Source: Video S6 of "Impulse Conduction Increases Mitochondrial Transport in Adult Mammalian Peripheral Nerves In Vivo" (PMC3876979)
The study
The authors expose the saphenous nerve of anaesthetised adult mice, label it with a dye and film mitochondria by confocal microscopy in resting and electrically active axons, to test how impulse conduction relates to mitochondrial movement, distribution and shape.

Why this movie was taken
It looks at a node of Ranvier in a myelinated axon while the nerve is stimulated at 50 Hz, upstream of the imaging site. Red is TMRM, a dye taken up by polarised mitochondria; it labels mitochondria in Schwann cells as well as in axons. The node can be recognised by the many labelled mitochondria in the Schwann cell there. Single panel; the foot is to the right, so rightward is anterograde (away from the cell body) and leftward retrograde. Frames are 1.97 s apart; the printed clock runs from 0 to 98 s. There is no scale bar, and the mouse line and the time since stimulation began are not given for this movie.

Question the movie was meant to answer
How do axonal mitochondria behave at and around a node of Ranvier while the axon conducts impulses at 50 Hz?

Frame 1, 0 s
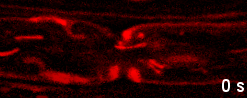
A myelinated axon is passing through a node of Ranvier, the short gap between two Schwann cells where sodium channels regenerate each impulse. At 50 Hz, every spike lets sodium in, and the Na⁺/K⁺-ATPase must spend ATP to pump it back out. Axonal mitochondria supply much of that ATP and buffer calcium. From other work, kinesin carries them anterogradely along microtubules and dynein retrogradely, while many stay docked; raised calcium can halt them through Miro, and local ADP may also favour stopping. The movie tests whether mitochondria cross, stop or gather at a firing node.

The Schwann cells mark the node with dense clusters of polarised mitochondria flanking the narrowed axon, and their thin outer cytoplasm probably gives the faint lines along the fibre. Within the axon, mitochondria hold TMRM, so they have kept a membrane potential during stimulation. Two slender ones lie in the proximal internode, aligned with the axon as its microtubules would be. A long one lies at the node, and a short oblique pair sits just distal to it; both are probably axonal, though TMRM alone cannot exclude Schwann cell. Dimmer, blurred profiles are probably out of focus rather than depolarised. One frame cannot separate docked from travelling mitochondria, and without a resting view, none of this arrangement can be attributed to firing.

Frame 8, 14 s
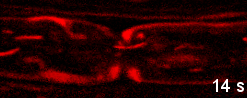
The axon keeps several mitochondria anchored while others just distal to the node come and go. The two slender proximal mitochondria and the long nodal one stay in place for 14 s, so they are probably docked, perhaps by syntaphilin, known from other neurons to tether mitochondria to microtubules. They also keep their TMRM, so firing has not visibly depolarised them. At 4–6 s an oblique segment briefly extends the nodal line distally, then is lost by 8 s without moving.

Distal to the node, one member of the oblique pair fades within about 4–8 s. The other remains until 12 s, then leaves only faint traces, while a short profile appears much farther distally. No intermediate position links the two, so they are probably different organelles. A nearby longer mitochondrion appears by 2 s, is lost at 10–12 s and returns in the same place. That fits slight focal movement better than transport, though transient depolarisation is possible. A small proximal mitochondrion becomes clear by 8 s and then barely moves.

No mitochondrion can yet be followed across the node. A faint speck in the constriction at 14 s may be one entering.

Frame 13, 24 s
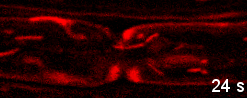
The node gains no traceable mitochondrion; its organelles mostly fade and return at fixed sites. By 16 s a compact, polarised profile is bright against the proximal end of the nodal line. It stays until 22 s and is weaker at 24 s. It was already present there at 0 s and faintly since, so it is more likely a resident moving into better focus than a newcomer, and TMRM alone does not show whether it belongs to the axon or the Schwann cell. At 24 s an oblique segment extends the nodal line distally, along the same course as at 4–6 s. That is best read as the same stationary organelle returning, not one that has slipped past through the constriction.

Focus probably explains other changes: a thin oblique profile distal to the node and a spot farther along both show at 16 s, fade, and return together at 24 s. The profile lies where the oblique pair was, so the pair was probably not transported away. The faint speck in the constriction fades after 18 s without advancing, so it gives no evidence of entry. The slender proximal mitochondria and the short distal one hold position, consistent with docking.

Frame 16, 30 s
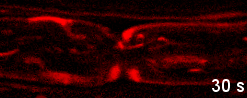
The axon shows no transport at the node in these seconds; its mitochondria keep fading and brightening where they lie. The oblique segment just distal to the nodal line is gone by 26 s without advancing, as it went after 6 s. A second visit to the same place argues against one passing mitochondrion and for a stationary one at the edge of the optical section. Its neighbours do not dim with it, so the shift is local, perhaps of the organelle itself, rather than of the whole focal plane. At 30 s a short polarised profile appears slightly farther distally. No intermediate position connects it with the lost segment, so an arrival is not shown. At the nodal line's proximal end, the compact profile brightens again by 26 s and stays to 30 s.

One slender proximal mitochondrion, earlier judged docked, drops sharply in signal between 26 and 28 s, leaving a faint line in the same place. That argues against transport; slight focal drift is likeliest, with depolarisation possible. Its neighbour remains visible at 30 s, so there is no general loss of mitochondrial potential during firing.

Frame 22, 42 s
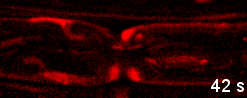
The axon's mitochondria are mostly staying in place at the firing node, and still none can be followed across it. The compact profile at the proximal side of the nodal line is lost by 32 s. This exposes the line itself as two mitochondria lying end to end: a short proximal one and a longer distal one, with a dim gap between them through 40 s; both are weaker at 42 s. Both occupy the course the line has had since the start, so neither has just arrived. Contact alone does not show fusion.

Proximally, one slender mitochondrion holds its signal to 34 s and is lost by 36 s. An oblique profile, faint at 32–34 s, brightens at 36 s between it and the neighbour that dimmed earlier, then fades again. It lies at a different angle from both, with a faint trace of the old neighbour still visible, so it is probably a third mitochondrion at another depth. No path connects any of them, which fits shifts in depth better than transport, while depolarisation of single organelles remains possible.

Distal to the node, the short profile seen at 30 s is gone by 32 s, with no visible route. Farther along, the short mitochondrion brightens at its distal end by 32 s, where a spot showed at 8 and 24 s, then fades after 38 s; the tip beside it dims and returns in place. Small shifts in depth explain this better than sustained transport, though a short anterograde step is possible.

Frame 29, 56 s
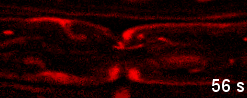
The axon regains two stationary mitochondria in view, one on each side of the firing node, but none visibly crosses it. A short polarised mitochondrion is bright in the proximal internode at 46 s and holds its position. It lies where a dimmer one was seen from 8 s until it faded in the thirties. An oblique one becomes bright just distal to the node at 48 s, where a short profile showed at 30 s, and also stays. With the same sites occupied before and no approach seen, both are more likely residents coming into focus than new arrivals that dock.

At the node, the longer distal mitochondrion vanishes at 46 s while its end-to-end partner stays bright, returns in place by 48 s, and is lost again at 50–52 s before recovering by 54 s. This supports two separate organelles at slightly different depths, in contact but not fused. The partner dims only at 52 s and recovers too. By 54 s the compact profile returns at their proximal end, in its earlier place; it could be axonal or Schwann cell.

Farther distally, the spot and the mitochondrial tip flicker in place, and a short profile is faintly visible from 52 s. With no lasting loss of TMRM from the nodal pair, sustained depolarisation there is unlikely.

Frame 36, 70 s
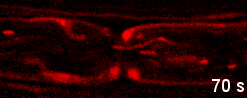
The axon now shows its clearest transport so far: one mitochondrion travels retrogradely toward the firing node. A short, polarised mitochondrion appears in the distal internode at 66 s, lies closer to the node at 68 s, and reaches the node's distal side by 70 s. It covers about one of its own lengths in the first step and two in the next, always in the same direction. A faint profile farther distally at 64 s may be its approach. Dynein is the likely motor, so firing at 50 Hz has not stopped all movement, though the mitochondrion has not yet crossed.

Its neighbours stay put. A compact mitochondrion in the distal internode returns at 58 s and holds position, probably docked; the spot beside it shows again at 64–66 s. The nodal pair dims at 58 s and partly recovers, then forms a continuous line with the oblique distal mitochondrion by 68–70 s, through the course of the segment seen at 4–6 and 24 s: end-to-end contact or a shared focal plane, not proof of fusion. The compact profile at the pair's proximal end is lost by 58 s without moving away, another change in place.

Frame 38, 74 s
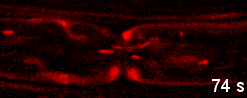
The axon carries a mitochondrion retrogradely through the firing node, the first crossing this movie supports. The organelle that had reached the node's distal side at 70 s most likely lies at the proximal edge of the constriction by 72 s, matching in length and orientation, and clears the nodal pair's proximal end by 74 s. Passage itself falls between frames. It moves about two of its lengths in the first step, no slower than before, but only half a length in the second, so dynein probably slowed or briefly stalled after the narrow axon. In mouse sciatic motor axons, retrograde mitochondria are on average about a quarter slower in the nodal constriction (PMC11544082), though one short step here cannot show that the node caused it.

A second, shorter mitochondrion seems to follow: profiles far distally at 70 s, nearer at 72 s and at the node's distal side by 74 s suggest fast retrograde transport. Its jumps span nearly five of its lengths, making that link less secure.

The nodal pair and the outermost proximal mitochondrion hold position, so docked and moving organelles coexist at 50 Hz. The oblique mitochondrion just distal to the node is lost at 74 s without moving. The travellers retain TMRM, so they remain polarised.

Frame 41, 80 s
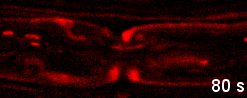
The axon carries both mitochondria retrogradely out of the node and into the proximal internode. The shorter one most likely crosses between 74 and 76 s, drawing alongside the longer, then overtakes it by 78 s. By 80 s they travel nearly abreast, and their distinct lengths make the identities fairly secure.

The longer one advances only about a quarter of its length by 76 s, roughly one length by 78 s and three by 80 s. This supports the earlier slowdown just proximal to the node, followed by release; in sciatic motor axons too, mitochondria speed up again after the constriction (PMC11544082). The shorter keeps up three to four of its lengths per frame past the same site, perhaps somewhat less than on its approach, so the constriction does not impose a uniform halt. Different motor engagement or microtubule tracks, with dynein the likely motor, could explain this.

Both travellers keep their TMRM. The nodal pair and outermost proximal mitochondrion hold position. The oblique segment distal to the node is lost by 78 s and the oblique pair beyond it sharpens, both in place. A faint profile near the distal limit at 76–78 s does not advance; it lies close to the one at 64 s, which therefore may not have been the first traveller's approach. The bright profile at the very edge by 80 s has shown there repeatedly, so it is not a new arrival.

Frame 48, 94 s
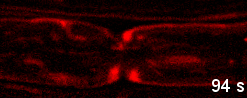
The axon finishes carrying the two retrograde mitochondria away from the node. Both are gone from the proximal internode by 82 s. The remaining distance to the edge of view lies within the range of their previous steps, so they probably left by continued dynein-driven transport, although the exit falls between frames. No other mitochondrion is seen crossing the node by 94 s, so traffic at 50 Hz looks sporadic here.

The bright profile at the distal limit stays at the same site, missing only at 88 s, so it is probably docked. A spot in the distal internode reappears by 82 s and also stays.

Several long-stationary mitochondria then lose signal: the distal tip by 90 s, the distal part of the nodal pair from 90 s, and the outermost proximal one at 92–94 s, fading in place. Fading without displacement argues against transport. A shift in focus is likeliest, since the distal spot and the Schwann cell clusters at the node keep their TMRM, but Schwann cell profiles along the proximal internode have dimmed over the recording and local depolarisation cannot be excluded. The compact profile at the node's proximal side shows again by 94 s, where it was at 16–30 and 54–56 s, so it is no new arrival.

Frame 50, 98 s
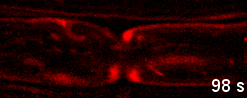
The axon ends the recording with no further mitochondrion seen crossing the firing node. Just distal to it, a thin oblique mitochondrion, barely detectable at 94 s, strengthens in place at 96 s and is sharply outlined by 98 s. It lies where the oblique pair was at the start and has shown repeatedly since, as at 24, 78 and 92 s. It is therefore probably a docked organelle coming back into the focal plane, though recovery of membrane potential could also raise its TMRM. The compact profile at the node's proximal side weakens by 96 s without advancing, as it has done before. The faint line through the constriction also fades by 98 s, while short, faint profiles sharpen in the proximal internode. Opposite changes in neighbouring places fit a slight tilt or local shift in depth better than general depolarisation.

Over 98 s, most axonal mitochondria stay put and two probably cross retrogradely, so conduction at 50 Hz permits passage. Without a resting recording of this node, whether firing alters traffic or docking remains open.

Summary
A node of Ranvier regenerates each impulse by sodium entry, and pumping that sodium out costs ATP that axonal mitochondria help supply. Schwann cell mitochondria mark the node throughout. Within the axon, most polarised mitochondria hold position, so they are probably docked. They include two lying end to end in the constriction, seen until they fade in the last seconds, and several in both internodes. Until about 60 s, profiles mainly appear, fade and return at the same few sites, best explained by small local shifts in depth and not by arrivals and departures.

The axon then shows its clearest transport. A short mitochondrion approaches from the distal side at 66–70 s and most likely crosses retrogradely by 72 s. A shorter one follows, crossing between 74 and 76 s and overtaking the first by 78 s. Both lie in the proximal internode at 80 s and are gone by 82 s, probably carried by dynein. By 98 s the nodal line has faded and an oblique distal mitochondrion has sharpened in place, more likely through focal drift than changed membrane potential.

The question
The movie answers this partly. During 50 Hz stimulation most axonal mitochondria at and around the node stay put, many keeping TMRM for long periods, while two short ones probably cross retrogradely. The frames from 66 to 80 s are the evidence. Each crossing falls between frames, so identity rests on matching length, direction and timing. No anterograde crossing or lasting accumulation at the node is seen. The first traveller slows just proximal to the node at 72–76 s and then speeds up to about three lengths per frame. The second passes with at most a modest slowing, so the node imposes no uniform halt. Elsewhere, mitochondria in mouse sciatic motor axons slow by about a quarter in the constriction and speed up beyond it, without imposed stimulation at 50 Hz (PMC11544082), so slowing here need not be due to firing. The study's unstimulated recordings also contain a few short moving mitochondria. With one node and no resting recording of it, the movie cannot show whether firing changes traffic, docking or shape. The flicker in place is not in step between sites, so a shift of the whole focal plane does not explain it all; brief depolarisation of single mitochondria cannot be excluded.

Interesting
1. The two travellers cross within seconds of each other after about a minute without a clear crossing. Transport may come in bursts, perhaps through a shared microtubule track or a local signal, or this may be chance. Confidence is low. Long recordings of many nodes, at rest and firing, could test for clustering.

2. The travellers are shorter than the longer nodal mitochondrion and the slender proximal ones, in line with sciatic axons, where stationary mitochondria are on average longer than moving ones (PMC11544082). Yet the other nodal mitochondrion and the outermost proximal one are as short as the travellers and stay put, so length alone does not decide. Confidence in the size difference is moderate, in its cause low. Length could be related to crossing, with syntaphilin removed or fission blocked.

3. A small profile beside the distal Schwann cell cluster looks ring-like at 30 s and again, faintly, at 80 s. It could be a looped mitochondrion, which in other cells can accompany stress, or paranodal cytoplasm cut in cross-section. Confidence is low. Three-dimensional imaging with a Schwann-cell-specific mitochondrial marker, then electron microscopy of the same node, would distinguish these.

